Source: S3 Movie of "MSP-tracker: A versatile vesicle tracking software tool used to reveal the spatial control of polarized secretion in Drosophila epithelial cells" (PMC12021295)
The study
The authors use the RUSH system in the follicle cell epithelium of Drosophila egg chambers. A tagged cargo is held in the endoplasmic reticulum (ER) by a streptavidin-KDEL hook until added biotin frees it all at once; its movement is then filmed live in dissected ovarioles.

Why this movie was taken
It is part of the basic description of how one cargo, the transmembrane protein Cadherin 99C (SBP-Halo-Cad99c, driven in follicle cells by traffic jam-Gal4), moves after release, in otherwise wild-type cells. After a title card there are four sections, each pairing the cargo with a different marker: GFP-Sec16 (ER exit sites), GFP-GMAP (cis-Golgi), GFP-Golgin245 (trans-Golgi and trans-Golgi network) or CellMask dye (plasma membrane). Cargo is magenta and marker green; overlap looks white. Colours are labelled in the CellMask section and taken from the matching figures for the others. Images are 1 min apart; the printed clock is time since biotin. Scale not stated.

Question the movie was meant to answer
Where is the cargo relative to each marker, and how does this change with time after biotin?

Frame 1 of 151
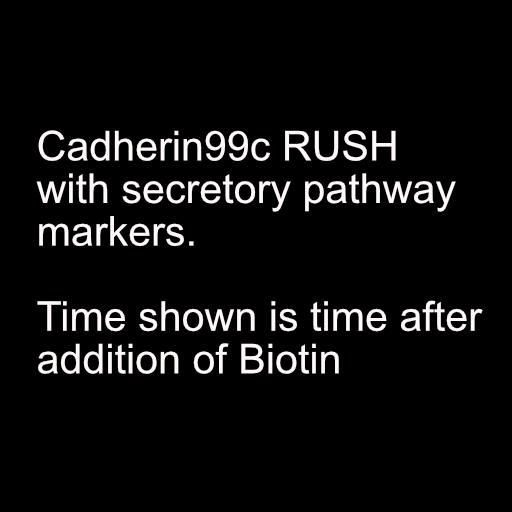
Follicle cells form a single-layered epithelium around the germline of the *Drosophila* egg chamber, with their apical faces toward the germ cells and their basal faces on the outer basement membrane. Cadherin 99C is a transmembrane protein that, from other work, belongs on the apical microvilli, where it helps set their length. To get there it must fold in the ER, leave in COPII carriers at exit sites scaffolded by Sec16, cross the Golgi from cis (GMAP) to trans (Golgin245), and be carried to the plasma membrane, which CellMask outlines. Fly cells generally lack a single Golgi ribbon; many small stacks are scattered through the cytoplasm, each beside an exit site, so the first step should be very short.

Normally cargo fills all these compartments at once. Here streptavidin-KDEL holds SBP-tagged Cad99C in the ER until biotin takes over the streptavidin sites, so a synchronized wave should leave. Comparing that wave with each marker tests the order and timing of the steps, and where the cargo finally arrives.

This frame is only the title card, which sets the clock to biotin addition. No cells are visible, so it shows nothing yet about whether the cargo is retained or already moving.

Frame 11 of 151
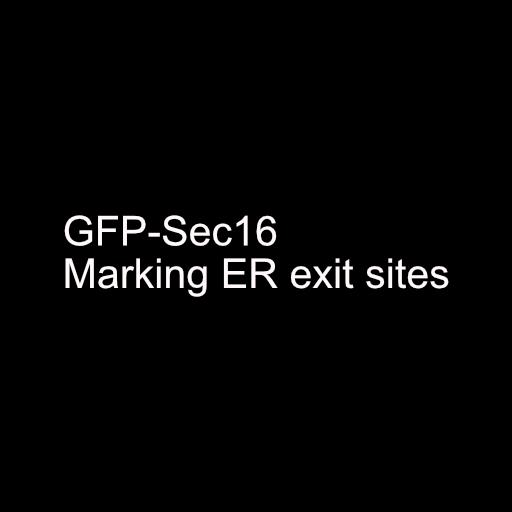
Sec16 is the first reference point for the cargo: a large peripheral scaffold on the cytoplasmic face of the ER that, from other work, concentrates the COPII machinery at exit sites. This frame is only the section title naming GFP-Sec16, so no cells are visible and no transport has been shown yet.

Because Sec16 stays at the exit site rather than leaving with the carriers, it should work as a fixed landmark. Hooked Cad99C should be spread through the ER network, with little enrichment at Sec16 puncta; after biotin, it should gather into spots on or beside them. One caution follows from the fly's paired exit sites and Golgi stacks: the two lie so close that cargo touching Sec16 could still be leaving the ER or could already be in the adjacent cis-Golgi. Sec16 alone probably cannot separate these, which is why the GMAP and Golgin245 sections are needed.

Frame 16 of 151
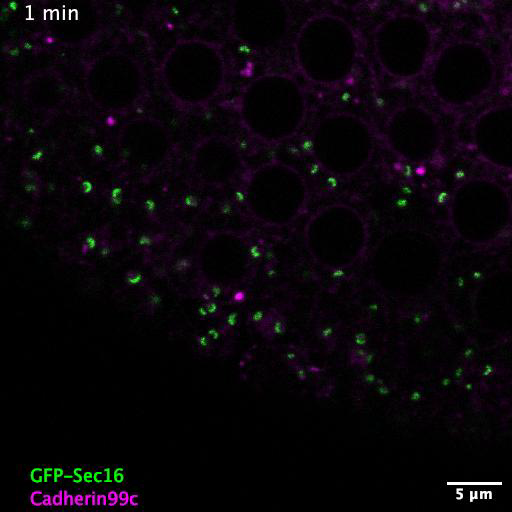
At 1 min after biotin, most Cad99C still appears to be in the ER. It forms a faint mesh through the cytoplasm and thin rims around the dark nuclei, as expected because the outer nuclear membrane is continuous with the ER. Sec16 already marks many separate exit sites, so the cells have their export machinery assembled before the wave arrives. Many sites are cups or crescents up to about 1 µm across, probably curving around the side of a neighbouring Golgi stack, which would keep the ER-to-Golgi step short.

The exit sites are not cargo-free, however. About two-thirds of them carry a weak excess of Cad99C over the surrounding ER, although only a small minority are clearly loaded. This could be the first release, slight leakage past the hook, or ER and Golgi lying too close to separate, so later loading must be judged against this low baseline. A few bright Cad99C spots lie away from Sec16. So soon after biotin, they are more likely pre-existing cargo, perhaps leaked protein in endosomes or lysosomes, or aggregates, than new carriers.

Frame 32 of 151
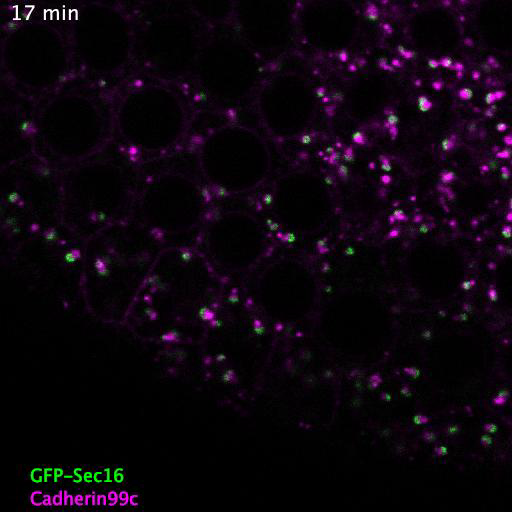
Biotin has freed Cad99C, and the wave has entered the exit sites and begun to move past them. By about 6 min cargo overlaps many Sec16 cups. From 9 to 14 min it builds into bright spots in the hollow or along one side of the cups, as expected if COPII carriers feed a Golgi stack nestled there. Cargo this concentrated beside Sec16, rather than on it, is probably already in the Golgi.

By 17 min many Cad99C spots have no Sec16 partner, so some are probably post-Golgi carriers, though Golgi lying out of plane from its exit site is possible. Their crowding in one region may partly reflect a shift in focal depth. Nuclear-envelope signal is weaker but persists, so ER emptying is incomplete. Faint lines now follow some cell borders, perhaps first surface delivery, which CellMask must test. A few Sec16 sites stay cargo-free around a nucleus with no visible cargo rim, suggesting that this cell expresses little Cad99C.

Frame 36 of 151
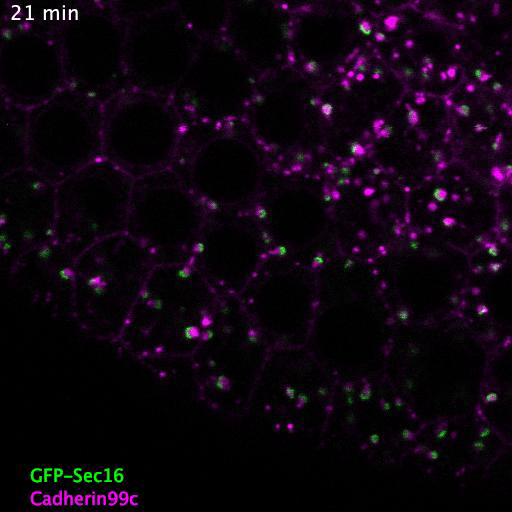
Cad99C is now probably reaching the cell surface while the rest of the wave is still in the Golgi. Between 17 and 21 min, the faint cargo lines become continuous polygonal outlines around many follicle cells, while the nuclear rims fade further, so the new outlines are unlikely to be residual ER. Many outlined cells still have their nuclei in the plane, so these are probably lateral membranes, although cargo's known home is apical. That could mean some cargo is delivered laterally or spreads there after insertion; a slight focal change could also make borders clearer.

Small Cad99C spots lie along the borders, consistent with carriers near the membrane, but no fusion can be resolved, and at 1 min spacing individual carriers cannot be followed reliably.

Many Sec16 cups still hold bright cargo, so Golgi export is spread over many minutes rather than emptying at once. Sec16 itself stays at its sites as cargo moves on, as a fixed scaffold should.

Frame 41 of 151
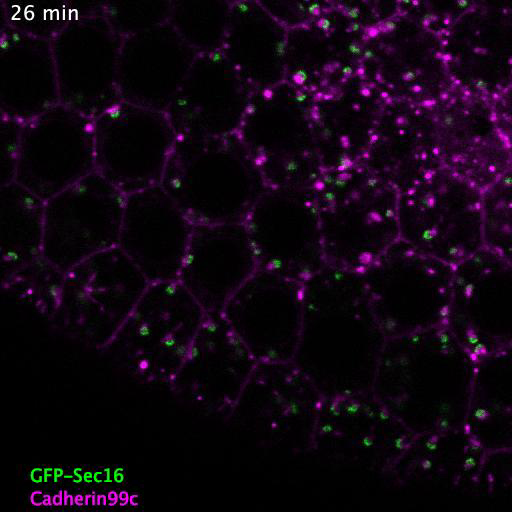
Cad99C is accumulating at the cell surface and, probably, now on the apical side, its known home. The borders strengthen steadily between 21 and 26 min, and more of them are continuous, while nuclear rims are hardly visible, so the surface is gaining cargo as the ER supply runs down.

From about 23 min a diffuse, speckled sheet of cargo appears and spreads within the crowded region. The curved epithelium is probably cut basally at the egg chamber's outer edge, through nuclei farther in, and apically in this innermost region. The sheet may therefore be apical membrane and microvilli seen face-on, and the many small spots around it carriers gathered below that surface. Focal drift could also bring this sheet into view, and without an apical marker the assignment stays tentative.

More Sec16 cups now hold little cargo, though some remain loaded, so the wave is draining unevenly from Golgi beside persistent exit sites.

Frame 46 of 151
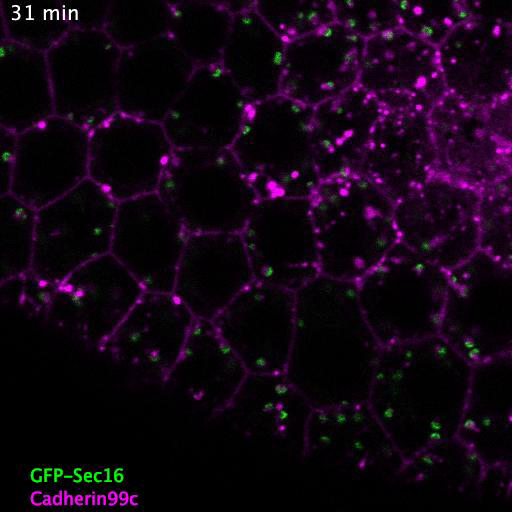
Cad99C is moving from internal compartments to the surface, and Golgi near the exit sites are emptying further. The lateral outlines become stronger and more continuous from 26 to 31 min, even around cells whose nuclei stay in the plane, which favours real membrane accumulation over a change of focus alone.

The putative apical sheet brightens and extends into neighbouring cells, most clearly from 29 min. Small Cad99C spots pepper its margin, many without Sec16, as expected if post-Golgi cargo gathers beneath the apical membrane. In follicle cells Cad99C is known to be carried apically inside Rab11 endosomes (PMC4958304), so some of these spots may be that intermediate station; slight tissue drift could also enlarge the sheet. Only about a third of Sec16 sites are now clearly loaded, yet their scaffold persists.

Some large, bright Cad99C clusters remain near borders with no Sec16 in or beside them. They could be trans-Golgi, endosomes on the outward route or carriers bunched together, but cargo already retrieved from the surface is also possible, and Sec16 cannot distinguish these.

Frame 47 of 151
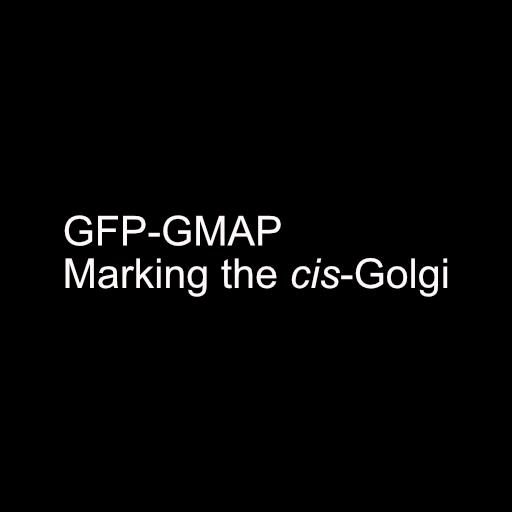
The cis-Golgi is the next landmark: GMAP, the fly relative of GMAP-210, is a long coiled-coil golgin that, from other work, sits on the rims of cis cisternae and helps capture incoming ER-derived vesicles. This frame is only the section title, so the Sec16 record stops at 31 min with surface outlines strong and some internal cargo remaining. What follows is a separate recording, and timing differences of a few minutes could reflect the sample rather than the pathway.

GMAP can test the suggestion that cargo packed into the hollows of Sec16 cups at about 9–14 min was already in the Golgi. If so, Cad99C should overlap or closely abut GMAP by then, and GMAP should lose cargo later while staying in place itself. Cargo lying just beside GMAP would probably be in later cisternae, which Golgin245 must confirm. Large late clusters without GMAP would fit trans-Golgi, carriers or endosomes, but GMAP alone could not say which.

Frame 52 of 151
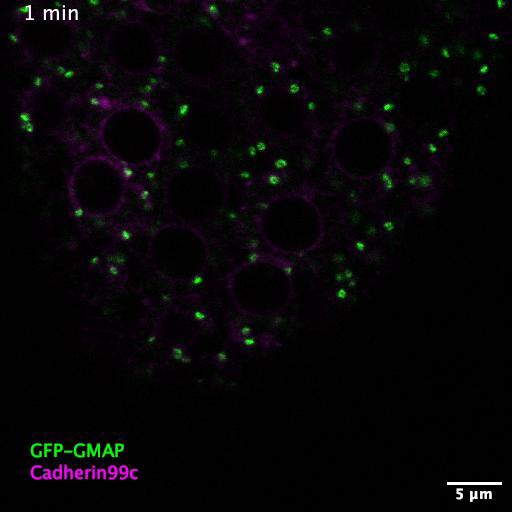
At 1 min, most Cad99C is again in the ER, so this sample starts from much the same state as the Sec16 one. Cargo outlines the nuclear envelope and lies faintly through the cytoplasm, while GMAP shows many separate Golgi units already in place. Several GMAP units are small rings or horseshoes, up to about 1 µm across. This fits a golgin held at the rims of cis cisternae seen face-on, with later cisternae probably stacked over the hollow.

Some GMAP units already overlap weak cargo, often beside nuclei with strong cargo rims, whereas units around the faint-rimmed nuclei mostly lack it. Cargo expression therefore varies between cells, as the Sec16 section suggested. The early overlap could be the first cargo arriving, slight leakage past the hook before biotin, or ER lying against the Golgi; a single time point cannot separate these. One bright Cad99C spot sits beside a GMAP unit rather than on it, and may be older, leaked cargo.

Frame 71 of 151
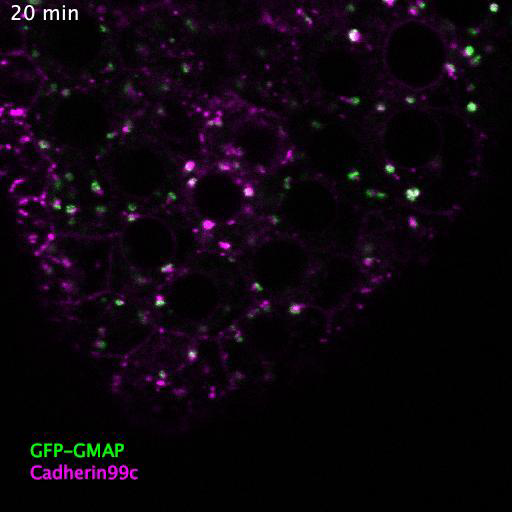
Cad99C is passing through the cis-Golgi and beginning to leave it. Up to 7 min most cargo is still in the ER and nuclear envelope, but by 10 min many GMAP units contain it, supporting the earlier idea that cargo in the Sec16 hollows had reached the Golgi. By 14 min the cargo is brighter and often offset to one side of GMAP. This fits movement into later cisternae of the same stack, whether by cisternal maturation or by carriers, which Golgin245 must test.

Between 17 and 20 min, many small or elongated Cad99C spots without GMAP appear, probably post-Golgi carriers, while nuclear rims fade and faint cell outlines emerge. Other Golgi still hold cargo, especially around a strongly expressing nucleus, so the wave is spread out. Many GMAP-free spots crowd the tissue's edge, which I took as basal in the Sec16 section; drift in the imaging plane leaves it uncertain which cell surface they lie near.

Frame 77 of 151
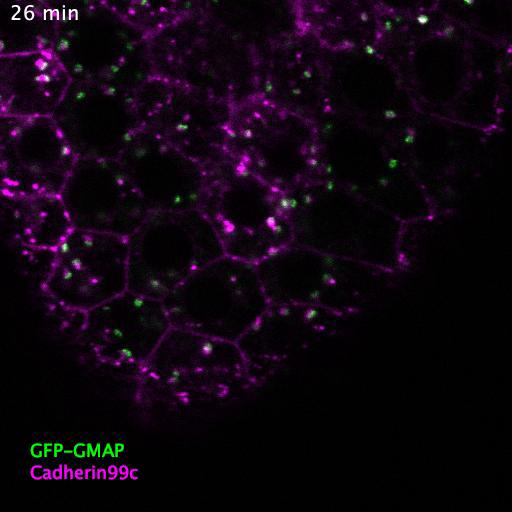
Cad99C is now building up on the lateral membranes while the cis-Golgi only begins to empty. Between 20 and 26 min the faint, broken outlines join into polygons, strongest from about 24 min. Several outlined cells still have their nuclei in the plane, which supports the lateral delivery inferred in the Sec16 section at similar times, although tissue drift also brings new borders into view.

GMAP units with clear cargo fall only from about seven in ten to six in ten, and the rest hold little, so new cargo is probably still entering as earlier cargo leaves. The golgin keeps its punctate pattern, as expected if cargo moves through while the Golgi persists. Some of the cargo-poor units may belong to cells that expressed little Cad99C; such cells could still look outlined, because a border combines two membranes that cannot be resolved here.

Around the strongly expressing nucleus, large cargo clusters remain beside or apart from GMAP, though fewer by 26 min. They are probably trans-Golgi still exporting a larger load, which Golgin245 must test. Small GMAP-free spots on and near borders fit carriers approaching the membrane, but endosomes would look alike.

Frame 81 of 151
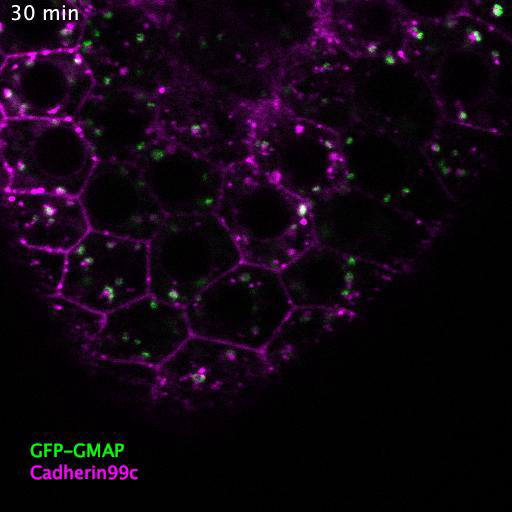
Cad99C keeps accumulating at the cell surface while its passage through the Golgi tails off without ending. From 26 to 30 min the lateral outlines become brighter and smoother around cells whose nuclei stay in the plane, so cargo is probably spreading within the membrane as more arrives. Some borders between strongly outlined cells carry thicker, elongated cargo patches, mostly without GMAP. These could be carriers crowded at the membrane, local insertion sites or endosomes just beneath it.

Many GMAP units are now nearly cargo-free, but others still overlap or abut bright cargo, including one beside the strongly expressing nucleus, whose large clusters have otherwise shrunk. Late cargo there fits a larger load still clearing, though drift changes which Golgi are in view.

Farther in from the tissue edge, a faint cargo haze becomes more evident by 30 min amid fewer distinct spots. It resembles the putative apical sheet of the Sec16 section, but a shifting focal plane could also reveal it.

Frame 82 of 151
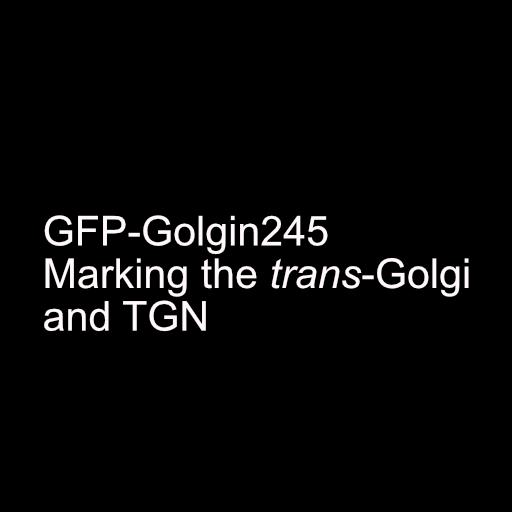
The exit face of the Golgi is the next landmark. Golgin245 is a long coiled-coil golgin that, from other work, the small GTPase Arl1 recruits to trans-Golgi membranes, where it captures carriers returning from endosomes. This frame is only the section title, so the GMAP record stops at 30 min with lateral outlines strong and some Golgi still loaded, and another recording follows.

If cargo crosses each stack from cis to trans, Cad99C should overlap Golgin245 later than GMAP, roughly as it became offset from GMAP at about 14 min, and stay there longer. The large, late clusters without GMAP should carry Golgin245 if they are trans-Golgi; if they lack it, carriers or endosomes become likelier. Small stacks may blur a delay of only a few minutes, and late overlap could include cargo retrieved from the surface, since fly recycling endosomes can lie against the trans-Golgi.

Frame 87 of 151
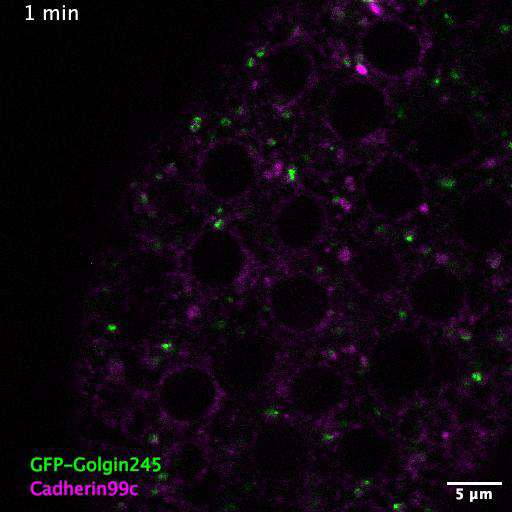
Most Cad99C is still in the ER at 1 min, and the trans-Golgi is in place but mostly not yet loaded. Cargo rims the nuclei and forms a faint mesh between them, while the brightest Golgin245 units, compact spots up to about 1 µm across and scattered through each cell, mostly carry little cargo. That is expected if cargo must first cross the cis-Golgi.

Cad99C is not wholly confined to the ER, however. Soft cargo patches of about 1 µm lie apart from Golgin245 or just beside it, and some dimmer Golgin245 units already overlap weak cargo. The patches could be exit sites or cis-Golgi receiving the first cargo, dense ER, or endosomes; the overlap more likely reflects slight leakage before biotin, or neighbouring compartments blurred together, than a full crossing within a minute. Two very bright cargo spots without Golgin245, near the nuclei, are probably older leaked cargo or aggregates. Later loading must therefore be judged against this low but non-zero baseline.

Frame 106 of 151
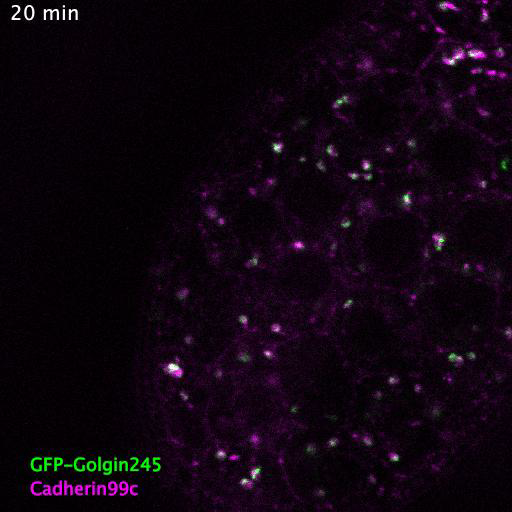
Cad99C has reached the trans-Golgi and is beginning to leave it. At 4 min most Golgin245 units still lack cargo; about four in ten are clearly loaded by 7 min, six in ten by 11 min and eight in ten by about 13–17 min. Over the same period cargo and golgin draw closer together, their centres moving from about 0.16 to 0.08 µm apart, as expected if cargo converges on this compartment; around GMAP the cargo moved to one side instead. Loading is earlier than the 14 min I predicted and no later than GMAP loading, so crossing these small stacks probably takes only a few minutes, too short to time across separate recordings. Most units still hold cargo at 20 min, supporting trans-Golgi as the later holding point.

Nuclear rims cannot time ER emptying here, because the focal plane jumps between 1 and 2 min and the rims weaken at once.

Smaller Cad99C spots without Golgin245, and faint cell borders, are visible by 20 min, consistent with post-Golgi carriers and first surface delivery. Large elongated clusters in one strongly loaded area are mixed: some contain Golgin245, others do not, so trans-Golgi explains only part of them.

Soft Golgin245-free patches recur after the jump, making endosomes or lysosomes with older cargo likelier than exit sites, though they cannot be traced to the first plane.

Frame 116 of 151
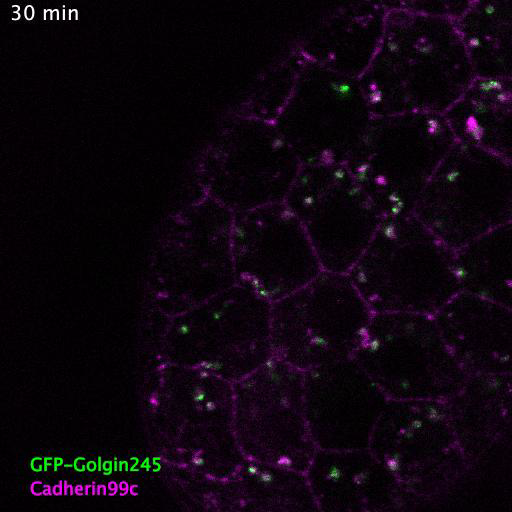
Cad99C is leaving the trans-Golgi and filling the lateral membranes. Borders are faint and broken up to 23 min, join around several cells by 25 min, and form strong polygons by 27–30 min. This third recording gives nearly the same timing as the other two, and many outlined cells are cut through their nuclei, so lateral delivery looks robust even though tissue drift helps reveal borders. No broad, speckled cargo sheet appears here, so apical arrival remains untested.

Many Golgin245 units are still bright with cargo at 22–23 min; by 30 min several carry little, but others still overlap it. That fits trans-Golgi export as a slow step spread over many minutes, though cargo recycled from the surface could add to the late overlap.

Cargo spots lacking Golgin245 persist on borders and at cell corners, and a large cluster near one border has Golgin245 at most along its edge. These are probably carriers or endosomes; a still frame cannot tell outward from inward traffic.

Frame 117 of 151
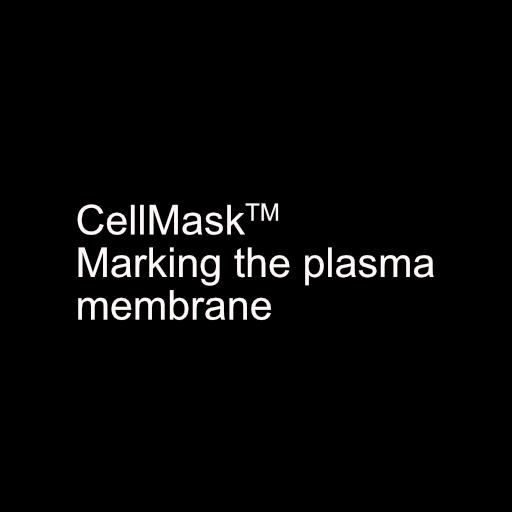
The plasma membrane is the last landmark. CellMask is an amphipathic dye that inserts into the outer leaflet of cell membranes, so it should outline cells regardless of how much Cad99C they express. This frame is only the section title, so the Golgin245 record stops at 30 min with strong lateral outlines and some trans-Golgi still loaded.

CellMask can separate delivery from focal drift: if borders are dye-labelled from the start but gain Cad99C only from about 17–20 min, the cargo outlines mean real arrival. Overlap still cannot distinguish inserted cargo from carriers docked just beneath the membrane. Because cells take the dye up by endocytosis, internal spots with both signals would suggest endosomes, whereas dye-free cargo spots would be likelier carriers or Golgi. The dye probably enters from the basal side, and junctions may limit its reach, so weak apical labelling would not rule out apical delivery.

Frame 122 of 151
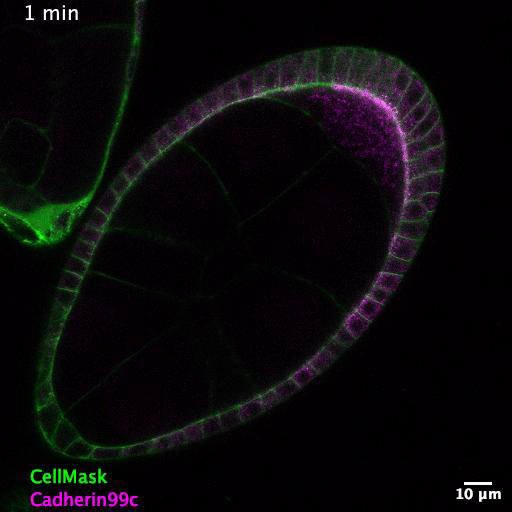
Most Cad99C is still in the follicle cells' ER, but here it does not start from a clean surface baseline. This egg chamber is cut lengthwise, finally separating basal, lateral and apical surfaces: follicle cells are tall over the oocyte, shorter over the nurse cells and flattest anteriorly, suggesting about stage 8. Cargo fills the cytoplasm and spares the nuclei, at levels that differ between neighbours, again fitting uneven expression.

CellMask outlines lateral membranes, and weak cargo signal already follows some of them, in the tall posterior cells and beside the strongest expressors. Later lateral filling must therefore be judged as a gain over this, not from zero. The dye also labels the apical interface and nurse-cell borders, so junctions limit it less than I expected.

Cargo-channel signal is already strong along the follicle cell–oocyte interface and granular inside the oocyte, far too early for released cargo. The interface may hold Cad99C that leaked past the hook, or autofluorescent material between the cells. The oocyte should not express this construct, so its granules are probably autofluorescent yolk or endocytosed Halo dye or protein; apical gain must be judged against this background.

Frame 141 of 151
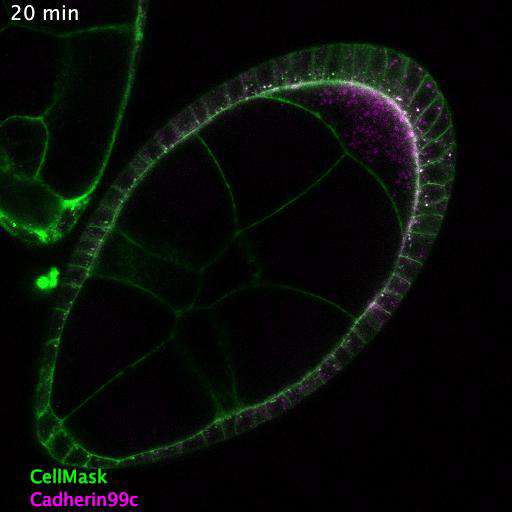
Cad99C is leaving the follicle cells' ER, but its arrival at the apical membrane is modest here. The diffuse cytoplasmic cargo gives way to spots by about 10 min, matching Golgi loading in the other sections, and by 14–20 min many spots lie in the apical part of the cells. By 20 min the cytoplasm has lost about a fifth to a quarter of its cargo, whereas the apical line has not brightened overall. Over the oocyte it dips by about a tenth to 10 min and then recovers, so new arrival may be replacing signal lost from it; only the balance between membrane and cytoplasm clearly shifts. A short apical patch beside the cells that began with the strongest cytoplasmic cargo starts to gain after about 13 min, but other parts of that group's apical edge fade. Stronger overlap with CellMask elsewhere mostly reflects more dye.

Lateral membranes carry less cargo than the apical edge, yet some facing the nurse cells gain it while their dye changes little, consistent with the polygons in the earlier sections.

Many spots contain both cargo and dye, so they are probably endosomes. They need not hold cargo taken back from the surface: Cad99C normally travels outward through Rab11 endosomes (PMC4958304), which could also receive endocytosed dye. Dye-free spots in posterior cells are likelier Golgi or carriers. CellMask keeps brightening nurse-cell borders as it penetrates deeper.

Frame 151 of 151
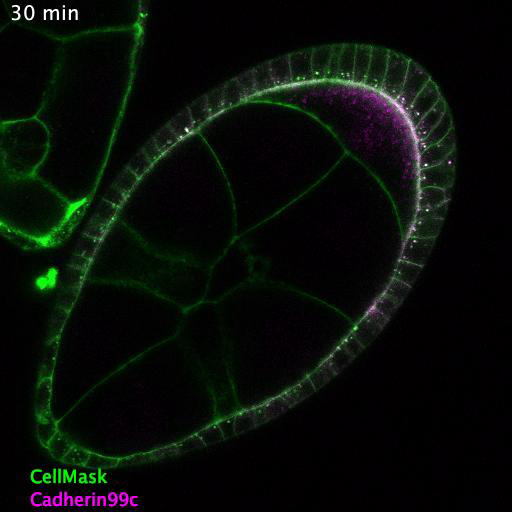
The follicle cells are running down their internal cargo while Cad99C stays concentrated at the apical membrane. Between 20 and 30 min the apical line holds steady on average, over both the oocyte and the nurse cells, so most of the cut surface shows retention rather than net filling. Real gain is local: the apical patch beside the strongly expressing nurse-cell-facing cells brightens by about a third, and other short stretches facing the nurse cells strengthen. Dye-free cargo spots become rare in the tall posterior cells, as expected if Golgi and carriers empty, although slight tissue drift changes which spots are in the plane.

Lateral membranes of the posterior cells gain some Cad99C overlapping CellMask while the dye on them hardly changes, so this is unlikely to be dye leaking into the cargo channel. Lateral Cad99C therefore looks real, but weaker than the apical pool in this egg chamber.

Spots just beneath the apical surface are now more conspicuous, some containing only dye and others cargo too. Their place and dye content fit recycling endosomes, where cargo on its way out and cargo taken back from the surface could mix; without a Rab11 marker or surface-only label, the movie cannot say which direction dominates.

